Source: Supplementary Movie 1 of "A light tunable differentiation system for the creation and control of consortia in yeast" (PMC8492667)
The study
The authors engineer budding yeast (Saccharomyces cerevisiae, BY4741 background) with a blue-light-responsive transcription factor, EL222, that controls expression of Cre recombinase. Cre acts on a cassette in the genome. They test how cells carrying this system respond to light in several culture formats.

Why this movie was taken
It tests the original system (without the growth arrest module used in another strain) under the microscope, in a microfluidic plate. Blue-light induction starts at t = 0 and is given as repeated 800 ms pulses. The movie is a merge of brightfield (grey), CFP channel (cyan) and YFP channel (yellow). Cyan is mCerulean, whose floxed coding sequence is transcribed from a constitutive promoter in the unrecombined cassette. Yellow is mNeonGreen, placed downstream of the second LoxP site to report recombination. Single field of view; the printed clock reads hours:minutes, from 00:00 to 15:42, with 6 min between frames. No scale bar is visible in the first or last frame.

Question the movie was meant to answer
How do reporter fluorescence and growth of these cells behave over time under pulsed blue light, and how uniform is the response from cell to cell?

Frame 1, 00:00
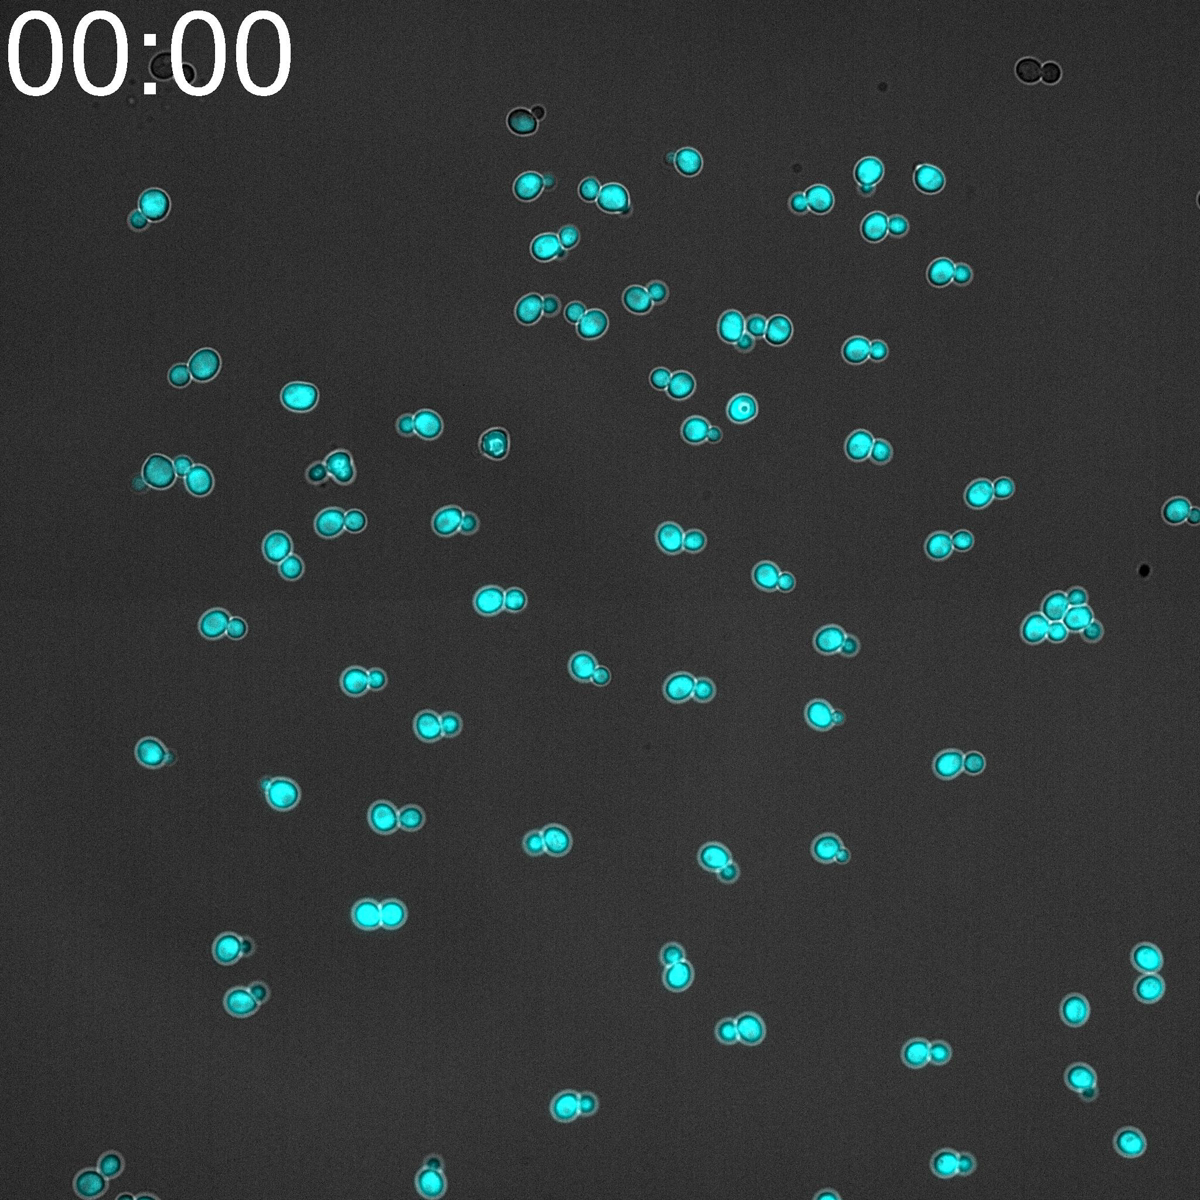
These budding yeast carry a light-operated genetic switch. From other work, blue light makes EL222 unmask its DNA-binding domain and dimerise (PMC9181742), and it relaxes back in the dark within seconds to minutes, so repeated pulses should keep it driving Cre transcription. Cre then recombines the LoxP sites and excises mCerulean, placing mNeonGreen under the constitutive promoter. EL222 activation is reversible, but the excision is permanent and inherited by all descendants. Each cell therefore makes an essentially all-or-none decision, and the movie asks when each one commits, how synchronously, and whether growth continues. mCerulean already made should outlast its gene, probably fading mainly as growth dilutes it.

At the start of induction the population is in the unrecombined state: almost every cell contains mCerulean and none shows detectable mNeonGreen, so there is little sign of leaky Cre activity in the dark. Most mothers carry buds, from tiny to nearly mother-sized, indicating an actively dividing, unsynchronised culture with ample space. Buds often look dimmer, probably because they are thinner. A few cells along one edge of the field show neither reporter, and one straddling that border is bright on its inner side only, so fluorescence light probably does not reach that strip; these cells say nothing about the cassette. Elsewhere, a few misshapen cells with patchy fluorescence may be unhealthy.

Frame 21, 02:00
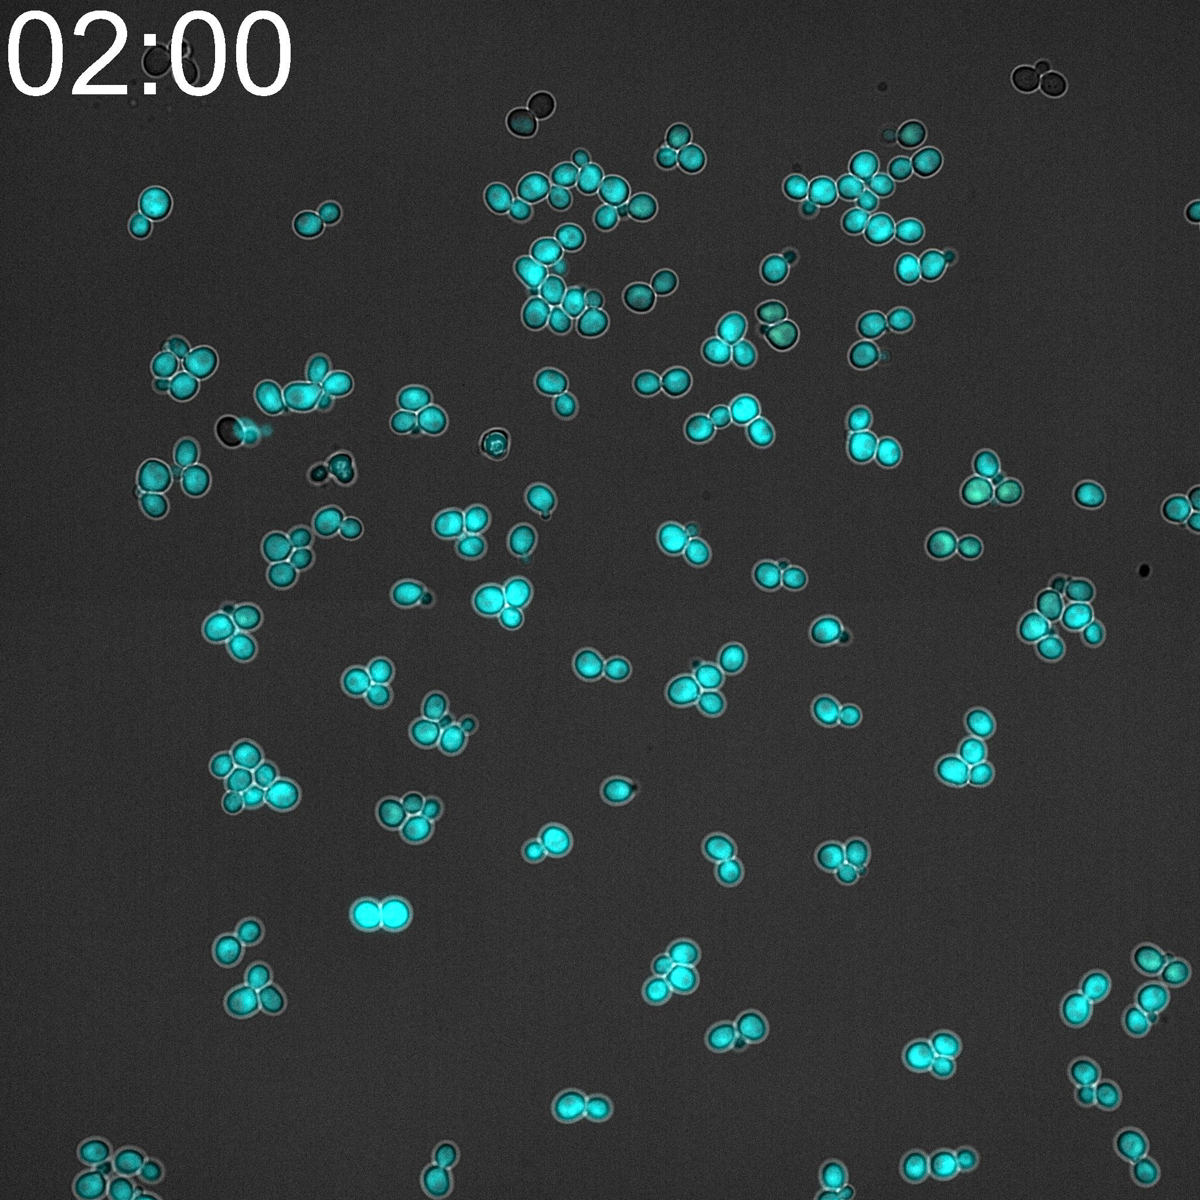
The first cells have switched: faint mNeonGreen became detectable on top of residual mCerulean at about 01:36, first in one or two small groups including a mother and her attached daughter, and by 02:00 a few cells show it clearly. This lag of about an hour and a half probably covers making Cre, excision, and then making enough mNeonGreen to see, so excision itself happened earlier. Most cells still show only mCerulean, so commitment or reporter build-up is already uneven.

Growth continues under the pulses. Most budded pairs have completed a division and rebudded, forming clusters of three or more, although some cells have also drifted in. mCerulean is dimming in many of these growing cells, which probably reflects dilution plus, where excision has occurred, lost synthesis. One equal-sized pair has enlarged without producing a new bud and stays very bright, as expected if synthesis continues without division. Its brightness sits at the top of the display range, so it cannot exclude some bleaching.

Cells in the unlit edge strip have made new buds, so they are alive. The misshapen cells have not grown and are losing mCerulean, so they are probably dead or dying.

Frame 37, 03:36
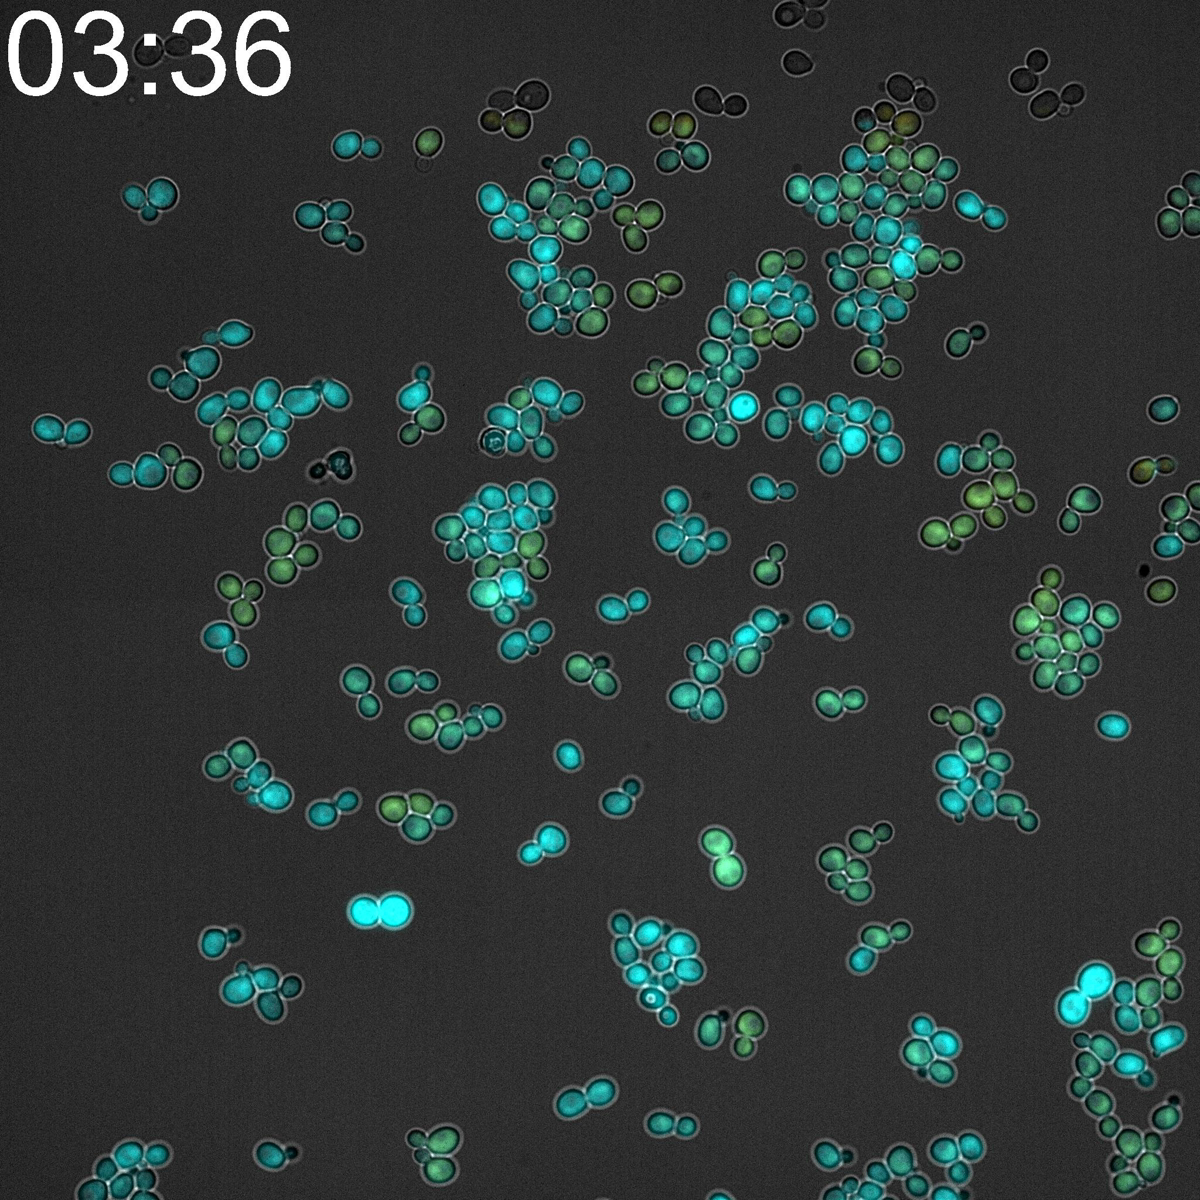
Switching has spread from a few cells to a large share of the population: detectable mNeonGreen now occupies about 40% of the reporter-positive cell area, against about 3% at 02:00. The earliest switchers, now with daughters, shifted first and have moved furthest toward mNeonGreen, and others joined steadily rather than in one wave. Most switched cells still hold both proteins, as expected if old mCerulean outlives its excised gene. One colony is almost wholly mNeonGreen-positive while others remain mostly mCerulean. Mixed colonies probably reflect excision at different times in related cells, though drifting cells have also joined them.

Budding continues in switched and unswitched cells, so excision has not stopped growth. The bright undivided pair persists. A second pair has swollen and brightened greatly in mCerulean without rebudding, and a third is gaining mNeonGreen while staying bright in mCerulean. All three fit synthesis continuing without dilution by division.

More cells now occupy the unlit strip along one edge, where reporter signal drops sharply even within one group. CFP-channel signal falls off slightly sooner than YFP-channel signal there, so cells on that border look more converted than they may be.

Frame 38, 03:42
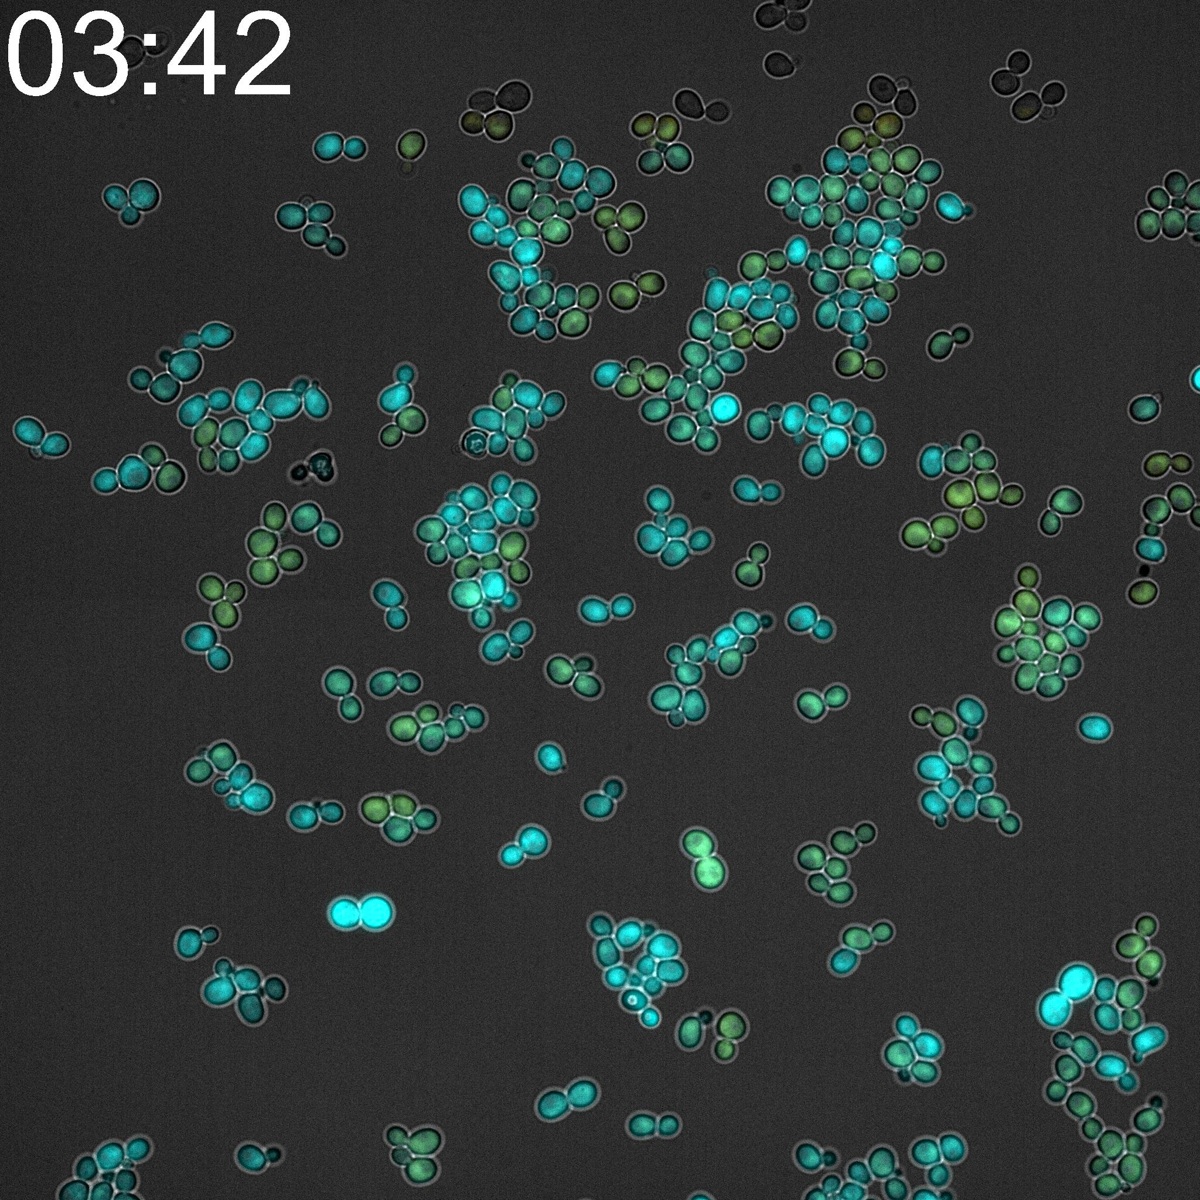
No new wave of switching is evident: cells that can be followed keep nearly the same balance of mNeonGreen and mCerulean, and the bright pairs remain unbudded. Six minutes is short compared with the hours over which reporter protein accumulates and old mCerulean is diluted. Steady expression therefore cannot rule out further Cre excisions, which would stay invisible until enough mNeonGreen is made.

The clearest change is in who neighbours whom. An mCerulean-rich cell now sits against a small mNeonGreen-containing group, and another lies between two larger clusters, where neither was six minutes ago. Elsewhere, a cell beside a multicelled cluster has left its place. These cells were probably carried by flow in the chamber, since budding yeast do not crawl. This strengthens the case that some mixed colonies come from mixing rather than different switching times within one lineage.

Growth appears to continue, with a probable tiny new bud on one mNeonGreen-containing pair.

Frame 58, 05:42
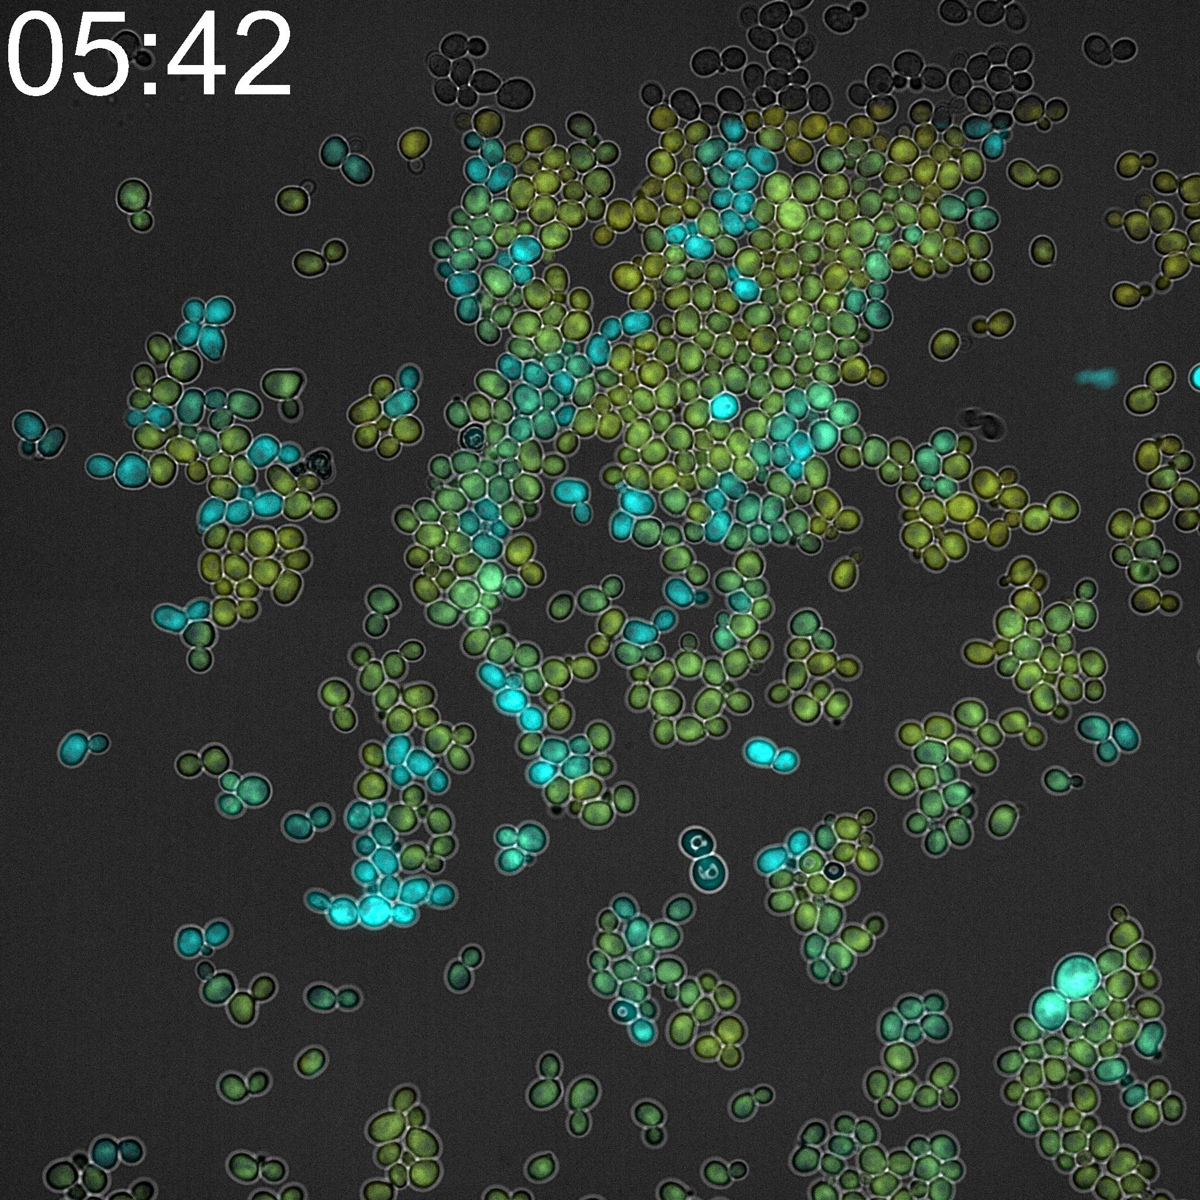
Most of the visible population has now recombined and is replacing its old protein pool: mNeonGreen dominates in most cells, and mCerulean has faded steadily over two hours, as expected when synthesis stops and growth dilutes what remains. Cell-covered area has about doubled, and separate colonies have merged into a crowded sheet, so switching has not halted proliferation.

A minority remains rich in mCerulean, often in contiguous patches that kept multiplying. Either their cassette is still intact or excision is too recent to show; the patches probably represent related cells, although some drifted in.

The swollen pair has enlarged further without rebudding and began gaining mNeonGreen between about 04:24 and 04:48, suggesting that conversion does not require division. Both members of the brightest mCerulean pair had budded by 04:24, ending their pause. The mNeonGreen-bright pair lost its mNeonGreen between about 05:18 and 05:36, leaving altered interiors, so it probably died. CFP-channel signal in at least one of the two cells fell more slowly and is still visible at 05:42, so leakage alone does not explain the loss. Acidification could have quenched mNeonGreen first, since in yeast mNeonGreen is rather pH sensitive and cyan proteins more robust (PMC6381139). Two cells in a neighbouring colony also went dark by 05:12, probably by dying.

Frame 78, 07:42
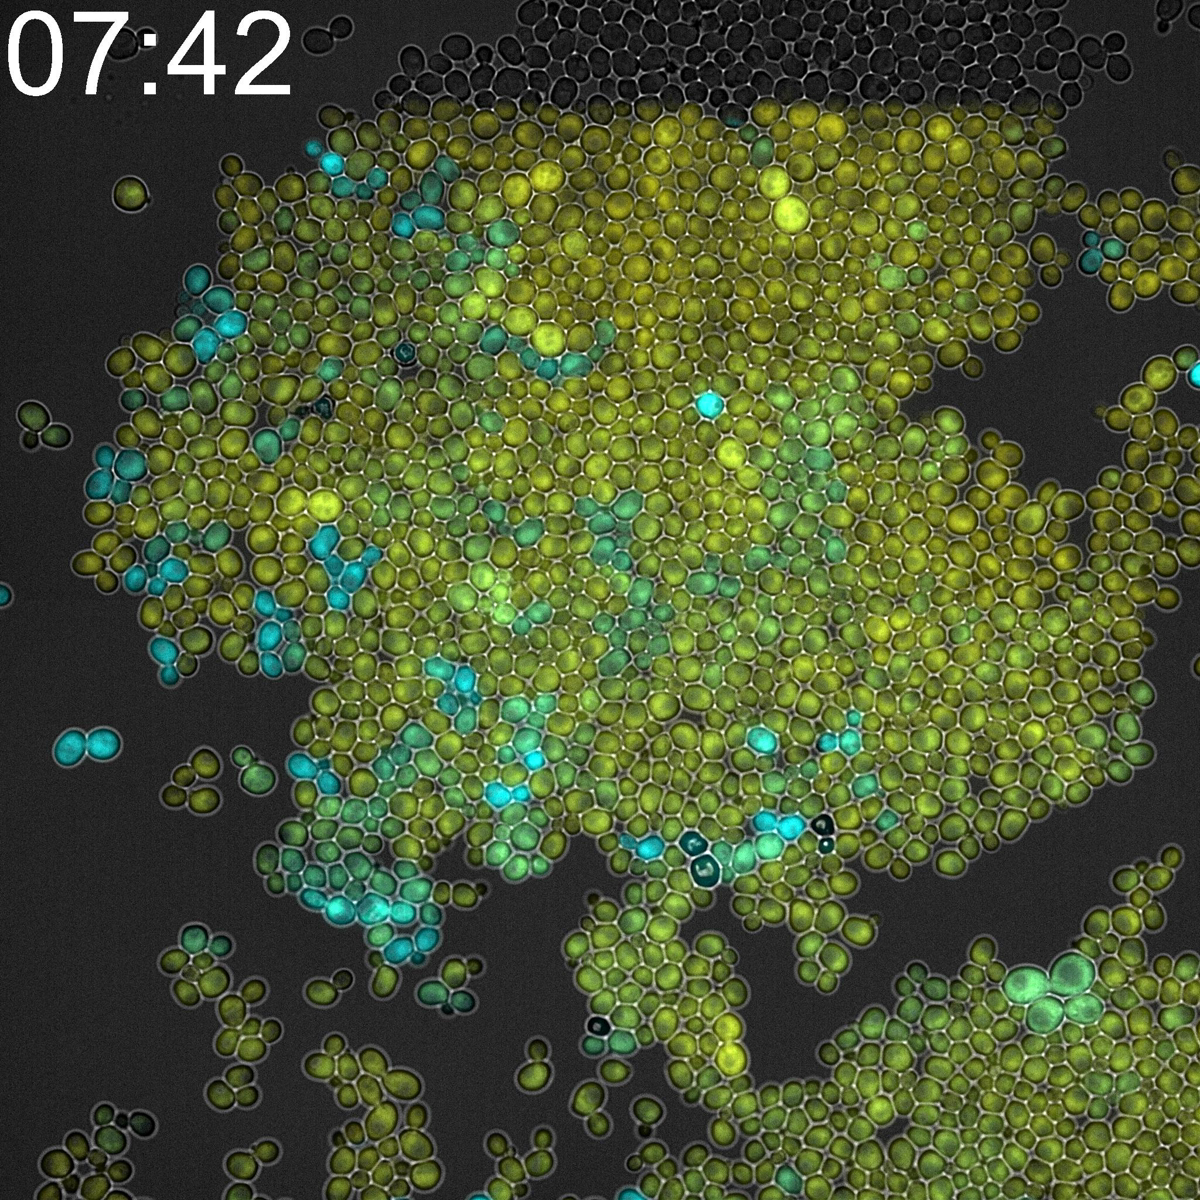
Proliferation and conversion run on together: cell-covered area has about doubled again, and the dividing cells have pushed one another outward until separate colonies joined and the gaps between them closed. mNeonGreen now dominates almost everywhere, as mCerulean continues to be diluted in cells that have lost its gene.

Several mCerulean-rich patches inside the sheet gained mNeonGreen and faded in mCerulean between about 06:24 and 07:42, so these were late excisers, or cells whose earlier excision was not yet visible, rather than cells unable to switch. Small mCerulean-rich groups remain, mostly toward the sheet's margins. One isolated pair there grew from mother plus bud to near-equal cells and has no detectable mNeonGreen, so nonconversion is not simply arrest. A single bright mCerulean cell within the sheet shows neither division nor conversion.

The swollen pair began rebudding by about 06:06 and has now produced large daughters, dimming in mCerulean while gaining mNeonGreen, so its block was temporary. A few enlarged cells hold unusually bright mNeonGreen, perhaps because they divide slowly. In the dead pair, CFP-channel signal kept falling until about 06:42, then began to rise again from about 07:24. Some of that rise may be light from mCerulean-rich cells now pressed against it.

